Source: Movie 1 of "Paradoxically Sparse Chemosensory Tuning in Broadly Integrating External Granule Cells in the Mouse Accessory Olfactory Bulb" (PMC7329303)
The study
The authors use an ex vivo mouse preparation that keeps the vomeronasal organ (VNO) connected to the accessory olfactory bulb (AOB). They deliver chemical stimuli to the VNO and measure responses of genetically defined AOB neurons by 2-photon calcium imaging and electrophysiology.

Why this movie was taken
It is an example recording from mitral cells, the AOB's principal neurons. Adult Pcdh21-Cre mice express the calcium sensor GCaMP6f (green, brighter when calcium rises) in Pcdh21+ cells, generally through a Cre-dependent virus. The paper does not explain the orange-red specks. The stimulus panel is dilute female mouse urine, fecal extract, 11 sulfated steroids (10 µM) and a vehicle control; which are shown here, and in what order, is not stated. Trials are 1 s Ringer's flush, 8 s stimulus, 11 s flush. Images were acquired at 30 frames per second; the movie is labelled 18X speed. No clock is visible in the frames supplied. One panel; scale bar 50 µm.

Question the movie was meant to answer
Does fluorescence in the labelled cells change during the recording, and if so, where, when, and how similarly between cells and over time?

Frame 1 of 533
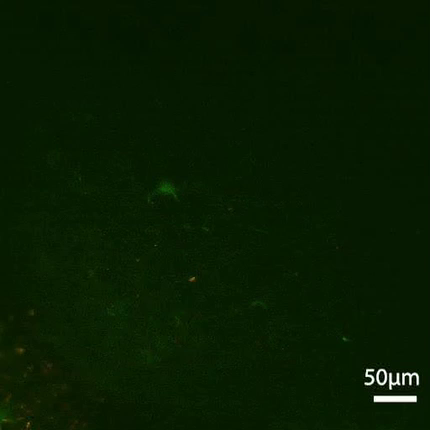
This is the second stage of the mouse vomeronasal pathway. Sensory neurons in the VNO bind chemical cues and send their axons to AOB glomeruli, where they release glutamate onto mitral cell dendrites. Each AOB mitral cell typically extends several apical dendrites into different glomeruli, so it can pool inputs, while local interneurons restrain its firing before it signals to the amygdala. With the VNO-AOB connection kept intact, stimuli reaching the VNO should make tuned mitral cells spike and admit calcium through voltage-gated channels (and glutamate receptors), which GCaMP6f reports as brightening. The test is which cells respond, and whether they share responses.

At this moment the labelled population appears mostly quiet. One soma-sized profile, about 20 µm across with short extensions, stands out above faint neuropil, and a few dim patches below it may be other mitral cells or dendrites. GCaMP6f is weakly fluorescent at resting calcium, so the dark tissue could hold silent expressing cells as well as unlabelled ones. The brighter cell may be active, or simply express more sensor or lie better in focus; one frame cannot separate these. The specks clustered at one edge are possibly autofluorescent material, and should not be read as activity unless they change.

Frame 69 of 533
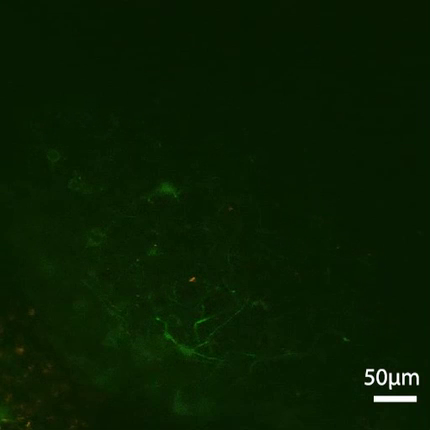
Two stimuli, labelled A6940 and then Q1570, recruit largely different mitral cell ensembles. In this lab's earlier work these codes denote epitestosterone sulfate and corticosterone sulfate (PMC4919516), an androgen and a glucocorticoid that could activate different VNO sensory neurons and so different glomeruli.

During A6940, thin dendrites lead several somata, but only by one or two frames (roughly a second), and a round cell with one visible process brightens in soma and process together. The clearer difference is in recovery: somata outlast the dendrites. Thin processes have more membrane per volume, so calcium probably clears faster there. During Q1570, a separate branching cell lights up through its soma and several dendrites, and is still bright after the label disappears, consistent with slow calcium clearance or continued firing.

A faint triangular soma behaves differently. It is already rising before the Q1570 label and nearly peaks before the branching cell responds, so its activity is probably spontaneous or a late effect of A6940. Its dark centre fits a sensor excluded from the nucleus.

The cell that stood out earlier barely changes, so its brightness probably reflects baseline expression or calcium rather than a response. The specks are also steady, as expected of autofluorescence.

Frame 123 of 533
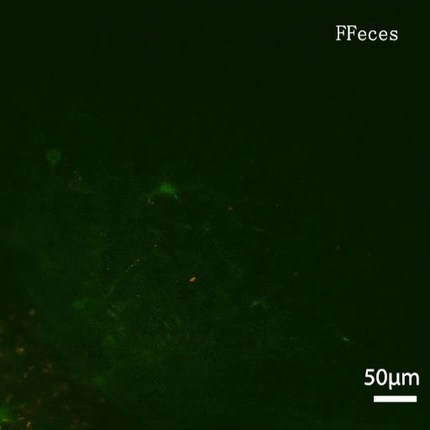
Q3910, hydrocortisone sulfate in this lab's panel (PMC4919516), evokes a weaker and more restricted response than Q1570, and the ensemble changes as it proceeds. The branching Q1570 cell first fades almost to background, so most of its calcium clears between trials. Early in Q3910 a compact node and the hooked dendrite in that cell's territory brighten again, while its soma hardly changes. Shared VNO input to the two glucocorticoids could explain this, as could neighbouring dendrites crossing the same spot.

From midway through the label, the pattern shifts to the cells that answered A6940: a V-shaped pair of thin dendrites, other short dendrites, the round cell with one process and a soma near the specks. They keep strengthening just after the label goes. By then the active pattern matches A6940 closely and Q1570 hardly at all, although Q3910 and Q1570 are chemically closer. Broad tuning to this androgen and glucocorticoid, or coordinated spontaneous firing of the same ensemble, could produce that. Somata again peak late.

Most processes then dim, and FFeces (probably female fecal extract) has just begun without a visible response, as expected if the stimulus is still reaching the VNO. The persistently bright cell remains unchanged.

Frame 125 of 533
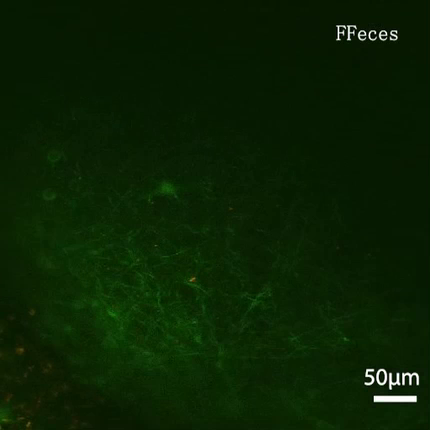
Fecal extract now drives a much broader mitral cell response than any of the three earlier stimuli. Within two frames, the nearly dark neuropil becomes a dense mesh of bright dendrites, starting in the region between the steadily bright cell and the speck cluster, then intensifying and including finer branches farther from the specks. Many cells probably contribute, because feces is a mixture whose ligands include bile acids, which strongly activate AOB neurons in other work (PMC4919516).

Dendrites dominate, but they do not clearly lead everywhere: one ring-shaped soma beside the round cell brightens in step with the mesh, while the round cell itself does not. Strong synaptic drive or spikes invading the whole cell could fill that soma as fast as its dendrites. Many of the other parent somata may lie outside the focal plane. The diffuse glow is probably out-of-focus dendrites. The bright cell and specks hold their position and change little, so a focus shift is an unlikely cause.

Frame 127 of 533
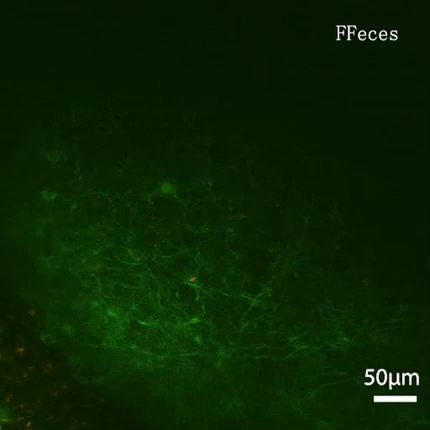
The fecal response is still building, and calcium keeps rising together in mitral cell dendrites and at least one soma. Two short, thick segments within the mesh brighten and stay bright, followed by long dendrites running along its side farthest from the steadily bright cell. Of the two round somata, the one nearer the mesh keeps brightening in step with the mesh, along with a thin process beside it, while its neighbour stays dim. The matched rise in that soma gives no support to a slower filling of larger compartments in this cell; spikes spreading through the whole arbor would fit better. The later long dendrites could belong to cells recruited after it. The selective somatic response suggests that even this mixture does not drive every labelled cell.

The long dendrites may owe part of their sudden appearance to a slight focus shift, since the steady cell's short processes dim a little, although the specks keep their brightness. The earlier brightening of the thick segments and soma is more securely calcium.

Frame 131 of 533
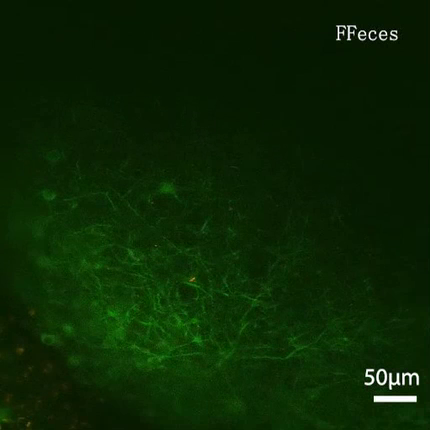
The fecal response is still growing, and mitral cell calcium now fills the dendritic mesh more completely instead of fading, so the VNO input is probably continuing, with GCaMP6f's slow decay adding to the build-up. The mesh fills gradually at first. Then a compact node where several thin processes converge brightens sharply, together with a thick branching dendrite on the side farthest from the steadily bright cell. The node could be a small soma, a branch point or part of a glomerular tuft.

Somatic recruitment stays selective. The round cell nearer the mesh remains bright and a long thin process beside it is now clear, while its neighbour stays dim. A ring-shaped soma beside the speck cluster also emerges, consistent with cell bodies following dendrites.

The two thick segments blend into the mesh, and some fine far-side branches fade as the thick one appears, so a slight focus shift may still contribute. The steady cell changes little, making focus alone an unlikely explanation for the wider brightening.

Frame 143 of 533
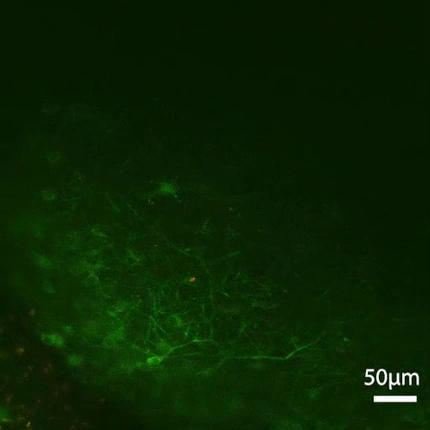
The fecal response is moving from dendrites to cell bodies. After the label disappears, calcium falls across most of the fine mesh, while a few mitral cells stay bright. The clearest is a soma at the mesh border nearest the speck cluster: it emerges around the end of the label, then brightens steadily along with a thick dendrite. That dendrite runs to the compact node described earlier, so the node is more likely a branch point on this cell than a separate soma or tuft.

A ring-shaped soma within the mesh also appears, and somata beside the speck cluster become more distinct. Slow calcium build-up and clearance in larger compartments could explain this, as could spiking that outlasts glomerular input. The long branching dendrite on the far side persists too, so decay differs between processes, not just between dendrites and somata.

The round cell nearer the mesh dims, showing that somata do not share one time course. Changes in the steady cell's short processes suggest slight focus drift, which may sharpen or hide some structures.

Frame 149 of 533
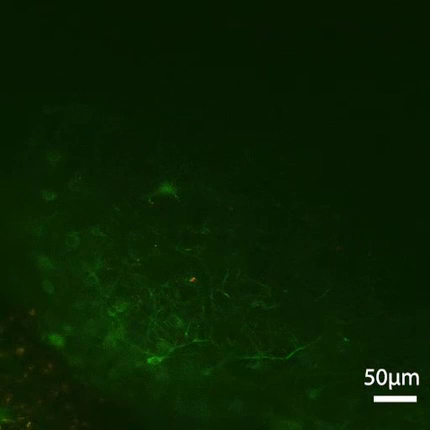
The fecal response is now mostly in its recovery phase: calcium falls steadily across the dendritic mesh and surrounding haze, while one mitral cell stays strongly lit. With the stimulus label gone, glutamate drive from the VNO axons is probably waning, and pumps and exchangers are clearing calcium, with GCaMP6f's own unbinding slowing the visible decay. The loss is smooth rather than stepwise, as expected if many dendrites recover together.

The soma at the mesh border and its thick dendrite dim little while their neighbours fade, and the long far-side dendrite persists, though its thin outer end weakens. Larger volume could explain this, but the ring-shaped soma within the mesh fades more, so size alone is not enough; this cell may have received stronger input or kept firing.

Other ring-shaped somata nearer the speck cluster look clearer, probably because the overlying glow has dropped rather than because they have newly responded. Slight focus drift may add to this, since the steady cell's short processes sharpen again.

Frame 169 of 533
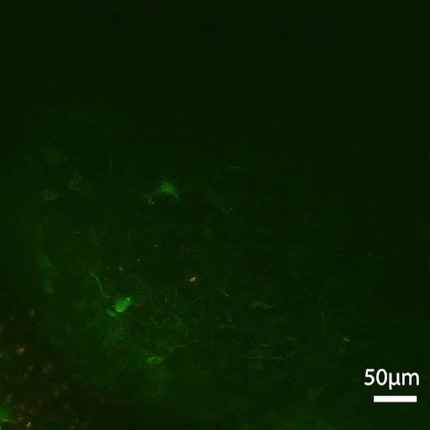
E1050 drives a sparse response, essentially one mitral cell, while calcium from the fecal response keeps clearing around it. The code probably denotes a sulfated estrogen, a single ligand that would reach far fewer VNO sensory neurons and glomeruli than feces. A soma in the speck-side part of the mesh, only dimly lit during fecal recovery, starts to brighten midway through the label and is still brighter after it disappears. A curved thin process nearby becomes clear before the soma's strongest rise. If it belongs to this cell, dendrites again lead the soma. A small neighbouring profile brightens too, and could be a second cell or part of the same one.

The mesh, the long far-side dendrite and the once-dominant soma with its thick dendrite all fade, so that cell's fecal response was prolonged but reversible. These opposite changes, with the steady cell little altered, argue against focus drift. Delayed or spontaneous firing remains possible without a repeat.

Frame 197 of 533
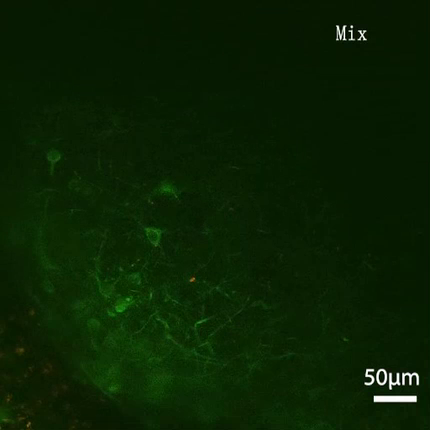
The mitral cells first return close to baseline, then Mix, probably a blend of the sulfated steroids, recruits many of them together. After E1050, its responding soma and the nearby curved process dim gradually as calcium clears. With no label showing, thin processes near the fecal-dominant soma brighten briefly and fade. No trial is missing from the regular sequence here, so this is probably spontaneous firing or a late effect of E1050.

Early in Mix little changes, then dendrites, haze and several somata brighten strongly. Pooled ligands would activate more VNO neurons and glomeruli, explaining a wider response than to any single steroid shown. The E1050 soma brightens again, supporting tuning to a component, and the stalked round cell, probably the one seen with A6940, reappears. A ring-shaped soma between the mesh and the steady cell also lights up, its dark centre fitting nuclear exclusion of the sensor.

The fecal-dominant soma does not stand out, suggesting Mix and feces drive different ensembles, although haze or slight focus drift may hide it. The steady cell barely changes.

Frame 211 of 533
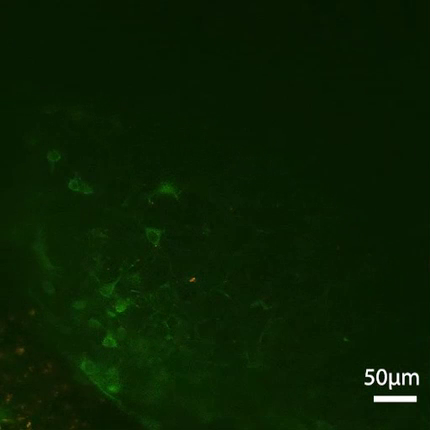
The Mix response shifts from dendrites to cell bodies and then subsides, as the fecal response did. While the label is still on, a branching mitral cell beside the E1050 soma brightens through its soma and two diverging dendrites. A triangular soma nearer the speck cluster and a pair of round somata beside the stalked cell also emerge, and both strengthen until just after the label goes. More somata along the speck-side border become distinct last. Staggered onsets could reflect slower somatic filling, or different input strength and firing in each cell.

The stalked round cell, already bright, begins to dim while the pair is still rising, so these adjacent mitral cells do not share a time course. The pair is distinct from the ring-shaped soma that feces recruited, which lies about 30 µm away and brightens only weakly here. The pair itself stayed dim during feces, so these neighbours separate the two mixtures rather than linking them.

The mesh and haze then fade while several somata stay lit, consistent with faster dendritic clearance. The finest branches vanish rather abruptly as the steady cell sharpens, so slight focus drift may exaggerate that loss.

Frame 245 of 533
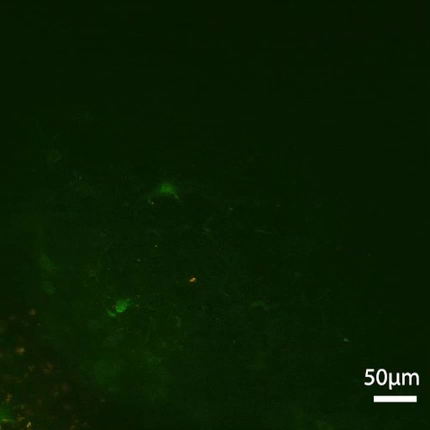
The population returns close to baseline after Mix, then E4105 selectively reactivates the mitral cell that responded to E1050. As Mix-evoked calcium clears, the triangular soma, the branching cell and the two round cells fade first, while the speck-side somata take longer. The E1050 soma dims too, but is still visible when the E4105 label appears. It then brightens while its neighbours stay dim or keep fading, peaks around the end of the label and is already dimming again.

The E prefix probably denotes another estrogen-like sulfated steroid, so both ligands could activate shared VNO receptors and feed the same glomeruli. Another rise in this cell makes spontaneous firing less likely as the explanation for E1050, although neither ligand has been repeated. The small adjacent profile again follows the soma, which favours one cell or two cells sharing input.

A second cell answers weakly. The fecal-dominant soma and its dendrite brighten early in the label and have faded again around its end, before the E1050 soma recovers. It receives some activity in this trial too, through weak VNO input or a spontaneous burst. The steady cell changes little.

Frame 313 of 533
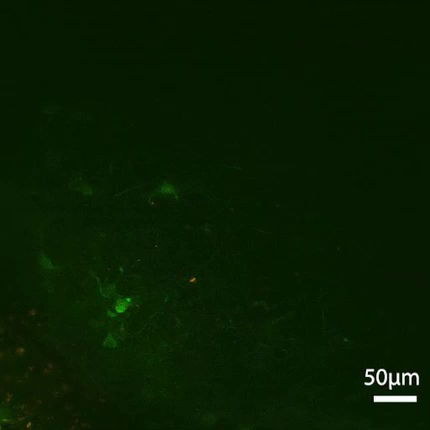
The mitral cells show no clear response to the vehicle, then A7864 drives the E1050/E4105 cell again along with several others. After E4105, that soma's calcium clears, and it keeps fading through MeOH, probably the steroids' methanol solvent. Only the triangular soma wavers slightly, as it did without a stimulus earlier, so solvent or flow alone is unlikely to explain the steroid responses.

A7864 lights up the soma, the nearby curved process, a wavy dendrite and a tapering soma nearer the specks. The rise is already under way when the label appears, so the label is not a precise stimulus clock. Once it goes, these processes and the tapering soma dim, while the main soma stays bright and a triangular soma below it strengthens. Mitral cell time courses thus differ even within one response.

The main cell's tuning now spans two steroid classes. Broad receptors could suffice: in transgenic VNO neurons, V1rj2 and V1rj3 each respond both to E1050, an estradiol disulfate, and to A7864, an androstenediol disulfate (PMC4501179). Inputs pooled from several glomeruli could also explain it.

The small adjacent profile outlasts the soma after E4105 but fades before it here, weakening the one-cell reading, though a separate dendritic compartment remains possible. The steady cell dims only slightly.

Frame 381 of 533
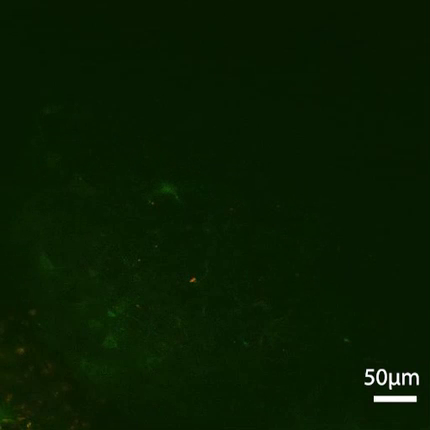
E0893 recruits a further mitral cell, and may also prolong activity in the E1050/E4105/A7864 cell. That soma was fading slowly before the label, but its decay halts at E0893 onset. The soma recovers slightly and thin dendrites beside it reappear, before a steep fall begins near the label's end. Its A7864 signal therefore takes about 15 s to halve, against 5 to 6 s after its earlier responses. Either A7864 caused prolonged firing, which AOB mitral cells can sustain after a brief input (PMC4684409), or E0893 drove the cell weakly. Weak drive is plausible, since this 17α estrogen activates V1rj2 about a hundredfold less potently than 17β forms (PMC4501179). The cell cannot be called unresponsive to E0893.

Meanwhile a soma-sized patch beyond the triangular soma brightens during E0893, strengthens after the label goes, then fades. Its blurred outline fits a cell body outside the focal plane.

A7010, testosterone sulfate (PMC4919516), draws only a weak response: the triangular soma and a few small neighbours brighten slightly, then mostly dim. The contrast with A7864 suggests that ligands of one class do not drive equal VNO input.

The steady cell loses about a quarter of its contrast over these trials and its short processes blur, so slow focus drift may weaken some responses here.

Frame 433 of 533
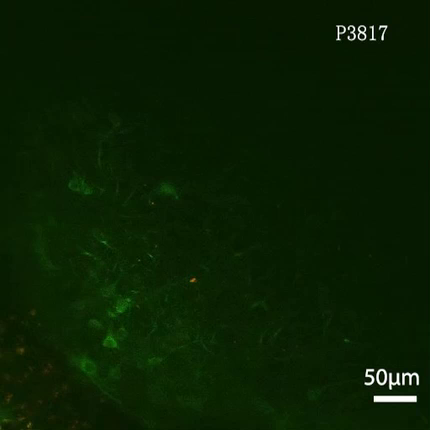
P3865 and P3817, probably two pregnanolone-type sulfated steroids, recruit overlapping mitral cells, but P3817 drives the broader response. During P3865, a soma with two diverging dendrites brightens early, probably the branching cell seen with Mix, together with the triangular soma and the paired round cells. The branching cell dips midway through the label, then brightens again to a second, equal peak around and just after its end, when the triangular and round cells are also clearest. One of the round cells dips briefly too, whereas the triangular soma mostly climbs. Two bursts of firing, interrupted perhaps by interneuron inhibition, could produce the double peak. The E1050 soma shows at most a slight rise, and most of this activity then falls.

With P3817, short dendritic segments in the former mesh, thin processes beyond the round cells and surrounding haze brighten together. The triangular and round cells return, joined strongly by the E1050 soma and a ring-shaped soma at the speck border. The E1050 cell's selectivity therefore extends clearly to one of two related ligands, probably through a distinct VNO receptor or pooled glomerular input. The steady cell and specks change little, arguing against focus drift as the main cause.

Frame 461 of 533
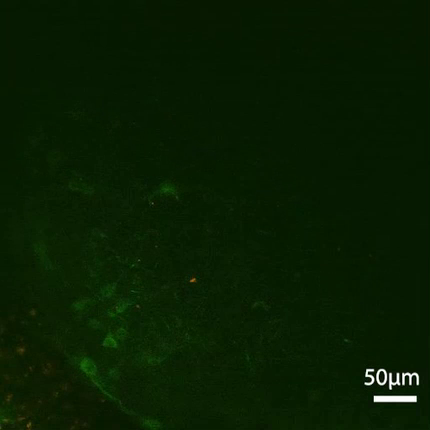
The P3817 response peaks with staggered mitral cell recruitment, then recovers toward baseline. A soma next to the E1050 cell, probably the branching one from Mix and P3865, brightens with its dendrite while the label is on, just as the E1050 soma passes its peak and starts to dim. These neighbours differ in timing under one ligand, perhaps because input strength, firing or inhibition by interneurons differs. A straight dendrite near the steady cell rises and falls with the stimulus, as do the paired round cells a little later.

After the label goes, the haze and most fine processes fade, and the triangular and branching somata follow more slowly. The ring-shaped soma at the speck border declines least. A thick process running from it along that border becomes clearer and remains so, ending near another soma-like patch. Calcium therefore does not clear quickly from every process; large calibre or continued firing could prolong it, though slight focus drift may sharpen this one.

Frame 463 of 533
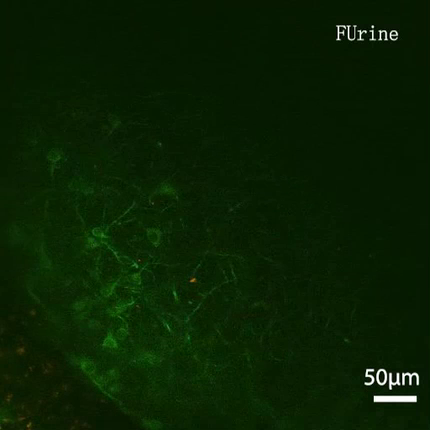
Female urine (FUrine) recruits many mitral cells at once, as expected from a mixture whose ligands activate several kinds of VNO sensory neuron. The first brightening coincides with the label, whereas feces followed its label by three frames, so the labels cannot be used to compare response speed. A multipolar mitral cell on the steady cell's side of the mesh brightens through its soma and several radiating dendrites together, then strengthens. Here a soma does not visibly lag, perhaps because strong synaptic drive triggers spikes that quickly invade the whole cell. Short thick segments and a long branching dendrite also light up, resembling those recruited by feces, so the two mixtures may share some glomerular inputs.

A ring-shaped soma between this cell and the steady one, probably seen with Mix, is faint at first and then clear, as is a round soma with a short stalk. Their sharper outlines show the sensor-poor nucleus.

The triangular soma, still bright from P3817, gains less than the multipolar cell, while the speck-border soma keeps dimming, so recruitment remains selective. A slight focus shift may exaggerate these differences, but the steady cell's persistence makes it an unlikely sole cause.

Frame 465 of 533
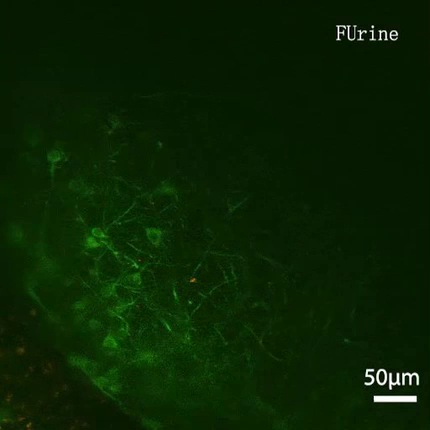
The female urine response keeps building, and calcium is now rising in mitral cell bodies more than in the dendrites that lit up first. A second soma pressed against the multipolar cell, dim as the response began, brightens steadily until it rivals its neighbour. The ring-shaped soma on the steady cell's side and the stalked round cell also strengthen. Continued glutamate drive and repeated spiking probably load these larger compartments, while GCaMP6f's slow decay sums the signal. Because two somata now meet where the dendrites radiate, I can no longer assign all of those dendrites to one multipolar cell, so its apparently simultaneous soma and dendrite onset is less secure.

More fine processes appear between these cells, suggesting wider recruitment. Some of that may be a slight focus shift: the triangular soma loses its dark nuclear centre, a small ring-shaped soma beside it disappears, and the speck-border soma blurs. The progressive rise of the second soma is better evidence for calcium.

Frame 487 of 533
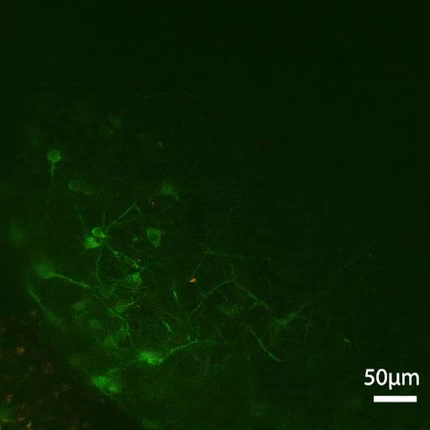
The female urine response passes its peak and shifts from the dendritic mesh to a few mitral cells, as with feces and Mix. The fine mesh and haze are strongest midway through the label, then fade as VNO drive probably wanes and calcium is cleared. Meanwhile a soma at the speck-side mesh border brightens progressively, its long dendrite becomes distinct around the end of the label, and both remain lit. Its position and dendrite match the fecal-dominant cell, which strengthens the case that the two mixtures share inputs.

Another mitral cell, with a single thick tapering dendrite, emerges only as the label ends, and a branching cell on the far side follows. Such late onsets could reflect weaker or slower input, or release from interneuron inhibition. The paired somata and their radiating dendrites persist, so dendrites do not all clear quickly.

The triangular soma drops rather abruptly after the label, while the stalked cell sharpens, so slight focus drift may contribute; the border soma's gradual rise is stronger evidence for calcium.

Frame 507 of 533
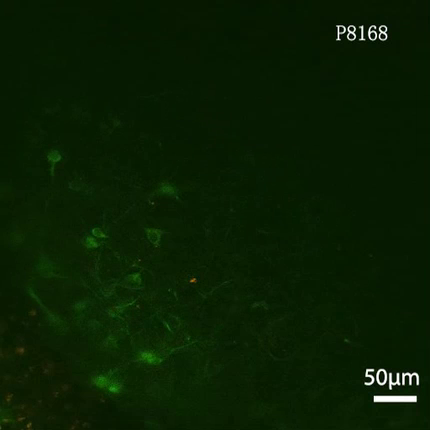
The urine response is now in recovery, and P8168, perhaps a third sulfated progestogen, has not yet recruited a clear ensemble. Calcium clears in a staggered order. The far-side branching cell and the long dendrites around it fade first, before the P8168 label appears. The cell with the thick tapering dendrite follows, although it was among the last to brighten, so its response was short as well as late, perhaps because its input was weak or interneuron inhibition cut its firing short.

The radiating dendrites fade next while the paired somata stay visible, so those dendrites were slow to clear rather than an exception to the dendrite-first pattern. The border soma outlasts most of its dendrite, and the speck-border somata also persist, as expected of larger compartments or continued firing.

Two cells interrupt the decline. The ring-shaped soma near the steady cell dims, then brightens again sharply just before the P8168 label and peaks early in it. Fresh firing or a small focus shift could do this, and its start before the label argues against a simple ligand response. Late in the label the triangular soma, nearly lost, begins to rise slightly. Residual urine-evoked calcium could still mask other small rises, and slight focus drift may hasten the loss of the finest branches.

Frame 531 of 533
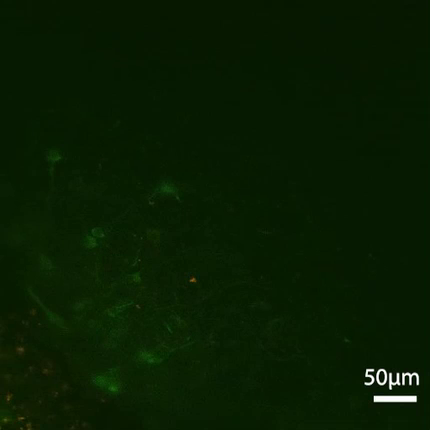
P8168 is followed by a small, late rise in two mitral cells while the rest of the population settles toward baseline. The triangular soma becomes visible again, and the branching cell, which had almost disappeared, brightens with it. Both peak around the end of the label and fade within about ten frames. These two cells also answered P3865 and P3817, so a weak response through shared VNO input is plausible. The triangular soma has fluctuated without a stimulus before, however, so coincident spontaneous firing remains possible.

Elsewhere urine-evoked calcium keeps clearing. The mesh and haze thin out, the border soma and its dendrite dim, and the stalked, paired and speck-border somata fade more slowly but stay visible. The ring-shaped soma beside the mesh, on the steady cell's side, holds part of its signal after the label, then drops almost to background late on. The steady cell also dims as its short processes sharpen, so a slight focus shift probably adds to that drop.

Against P3817's strong response, this weak one suggests that even related steroids can drive very different VNO input. Across the recording, mixtures recruit broad ensembles and single steroids sparser, partly overlapping ones, with recovery times that vary by cell. Without visible repeats, the reliability of each cell's tuning remains untested here.

